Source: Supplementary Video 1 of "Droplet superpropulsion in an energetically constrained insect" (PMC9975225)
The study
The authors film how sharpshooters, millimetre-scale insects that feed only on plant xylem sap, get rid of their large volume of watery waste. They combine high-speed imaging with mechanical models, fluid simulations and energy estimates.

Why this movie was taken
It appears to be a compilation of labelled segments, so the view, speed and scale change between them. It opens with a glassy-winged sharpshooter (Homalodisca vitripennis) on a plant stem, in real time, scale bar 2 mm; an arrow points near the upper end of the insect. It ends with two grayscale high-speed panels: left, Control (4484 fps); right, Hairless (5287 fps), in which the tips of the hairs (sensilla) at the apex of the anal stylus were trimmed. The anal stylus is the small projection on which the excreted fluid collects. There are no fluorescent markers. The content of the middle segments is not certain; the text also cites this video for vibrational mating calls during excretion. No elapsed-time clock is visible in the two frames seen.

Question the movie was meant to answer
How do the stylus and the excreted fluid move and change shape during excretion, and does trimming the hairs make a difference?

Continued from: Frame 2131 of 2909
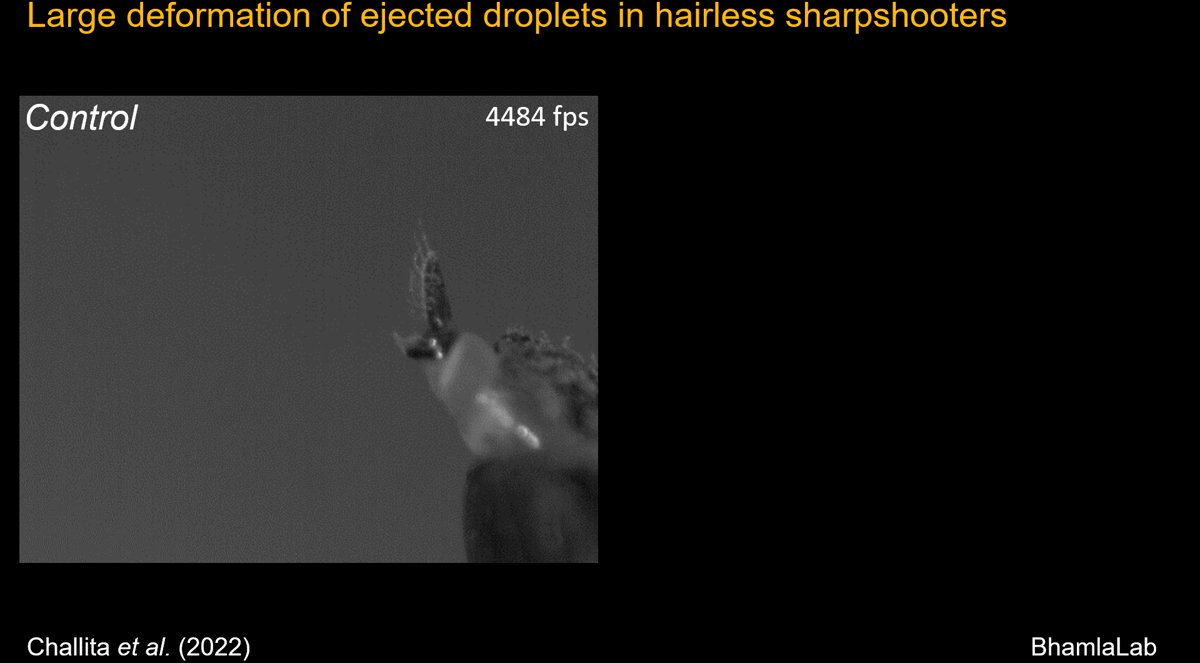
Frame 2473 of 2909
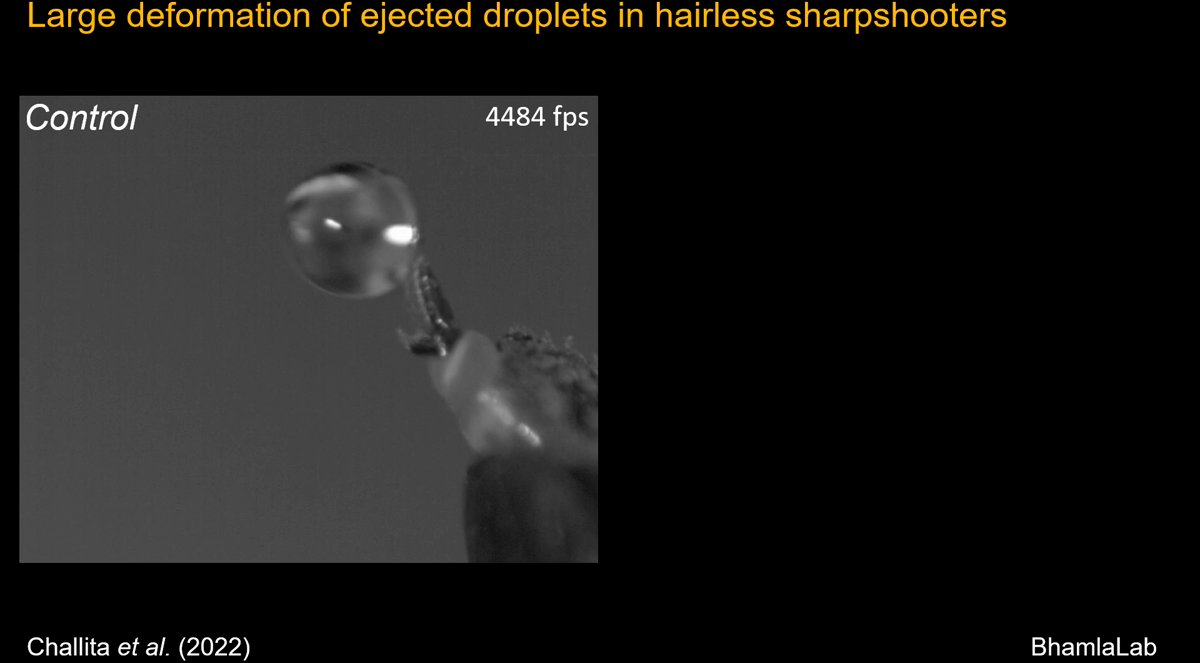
The control sharpshooter runs through filling, loading and the start of a throw. From bare rest, its stylus turns about 45° toward the body as water spreads thinly along the outer face near its base, then rounds into a drop. That start supports my guess that the anus opens between stylus and flap. Most turning comes early, making room. The drop's volume later about doubles, and just before launch there is a short late burst in which it gains over a third while the stylus turns roughly another 10°. This last step may be the loading itself, unless playback sped up here.

The stylus then swings outward by roughly 70°, about 15–20° past its resting angle, within 15 movie frames, at most about 3.3 ms if none were skipped. Overshoot fits stored elastic energy released quickly, though a muscle could help. The drop rides to the hair-bearing tip, where hairs probably transmit the last push, and in the frames I could check it stays within about 10% of round.

The picture is then frozen with drop and stylus still touching, so this is paused playback, not adhesion. Separation is not shown, and the trimmed insect has only just come into view.

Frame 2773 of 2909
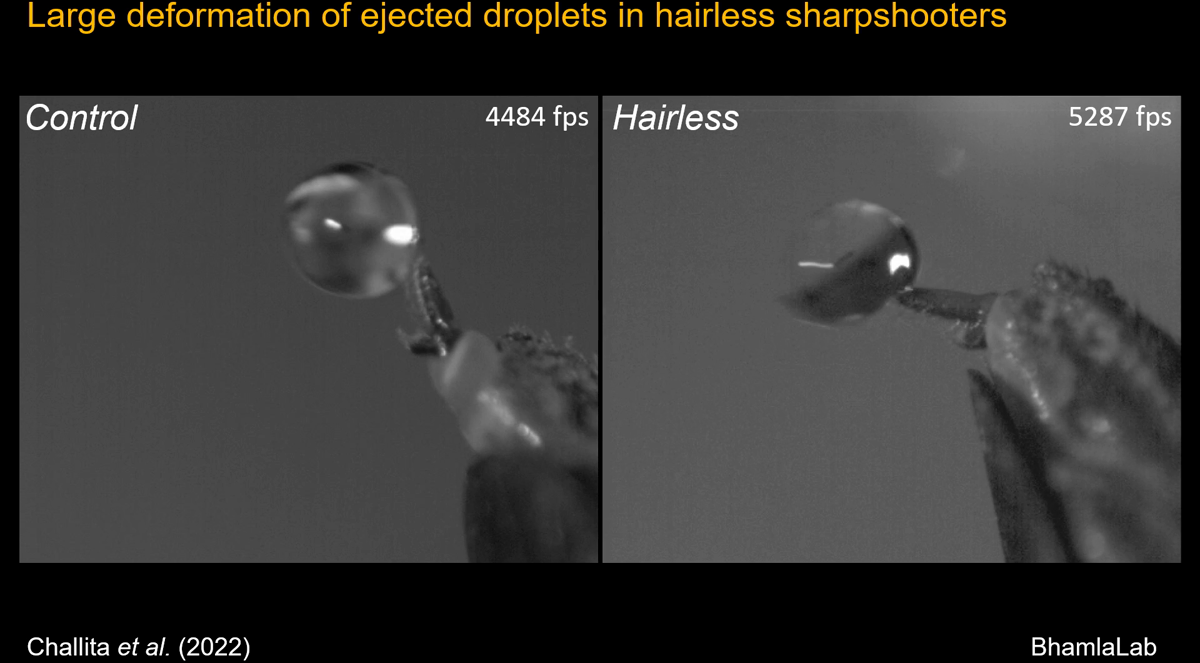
The trimmed sharpshooter now runs the same cycle: its bare stylus turns about 30° toward the body, fills, turns roughly another 20°, then throws. While filling, the drop lies broadly against most of the shaft, and its volume grows perhaps 1.5-fold late on. The stylus then swings outward by roughly 90°, some 40° past rest, within ten movie frames, at most about 1.9 ms if none were skipped. Turning, filling and fast recoil therefore do not require intact hair tips, consistent with a spring at the base.

The drop visibly deforms during the push. Nearly round just before release, it is squeezed in mid-swing to about 1.4 times longer along the shaft than across, although motion blur limits this figure. By the end of the swing it has sprung back to within about 10% of round, drawn out slightly on its leading side, so flattening and rebound fall within the throw. The push probably stores surface energy in the drop and returns it. This fits the captioned large deformation, but I have no control frame at the same mid-swing stage, so the hairs' role is not isolated.

The drop ends at the tip with its broad contact shrunk to a small patch, so adhesion gives way along the shaft first. Without hair tips, the shaft presses almost directly on the water. Both panels end frozen, and separation is unseen in either insect.

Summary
Sharpshooters drink dilute xylem sap, and their hindgut delivers the surplus water to the anal stylus as submillimetre drops held by surface tension. A glassy-winged insect formed and shed at least three drops, one about 0.75 mm wide, while its body stayed still (frames 67–331). In the blue-green species the stylus turned about 25° before any water appeared (331–361). A drop then grew to 0.51 mm, filling slowed as the stylus turned further, and the drop flew clear within five movie frames (361–775). Slow loading and fast release suggest a muscle-loaded spring with a latch; the authors' micro-CT scan labels a muscle near the stylus base, but neither muscle nor latch is seen working here. Puddled waste lay away from a feeding insect (955–1225), and five drops followed similar arcs at about 0.17 m/s (1237–1579). A probed stylus sprang back four times (1579–1687). In a close-up, a drop stayed attached while the abdomen tip shook it, and filling tapered (1687–2125). Control and trimmed insects both filled, turned and swung outward (2131–2773).

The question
The movie answers this partly. It shows the motion clearly: the stylus turns toward the body as a nearly round drop fills, then swings out fast, carrying the drop to its tip (control 2131–2473; trimmed 2473–2773). The drop changes shape on launch: the blue-green drop was about 1.2 times longer along its path in flight, and the trimmed insect's drop was squeezed in mid-swing to about 1.4:1 and then rebounded, with motion blur limiting both figures. Trimming the hair tips did not prevent the cycle. Contact differed: hairs lay between shaft and drop in the control, whereas the trimmed shaft pressed almost directly on the water. The control drop stayed within about 10% of round in the frames checked, which agrees with the caption, but no control frame matched the trimmed mid-swing stage. Both close-ups freeze before separation, and one insect per condition cannot establish a hair effect.

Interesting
1. Before its filling tapered, the blue-green insect shook its drop back and forth (about 1880–1980). The paper mentions vibrational calls during excretion, so this may be signalling; a failed release or passive wobble is possible. I am sure of the shaking, not its cause. Test: record stem vibration by laser together with high-speed video, with and without a partner on the plant.

2. Outflow slowed as loading began in one blue-green clip (571–696), and tapered as turning stopped in the other (1903–2125). Drop size or stylus angle might feed back on the hindgut, perhaps through the sensilla; emptying of the gut is an alternative. I am fairly sure of the tapering, not its cause. Test: compare drop volumes before and after silencing sensilla, while recording gut muscle.

3. The trimmed stylus swung about 40° past rest, against 15–20° in the control (2473, 2773), and its drop was visibly squeezed. Hairs might soften the push and alter how drop and stylus share momentum, but individual, drop size or view could explain it. Confidence is low. Test: film the same insects before and after trimming, with sham handling and matched drop volumes.

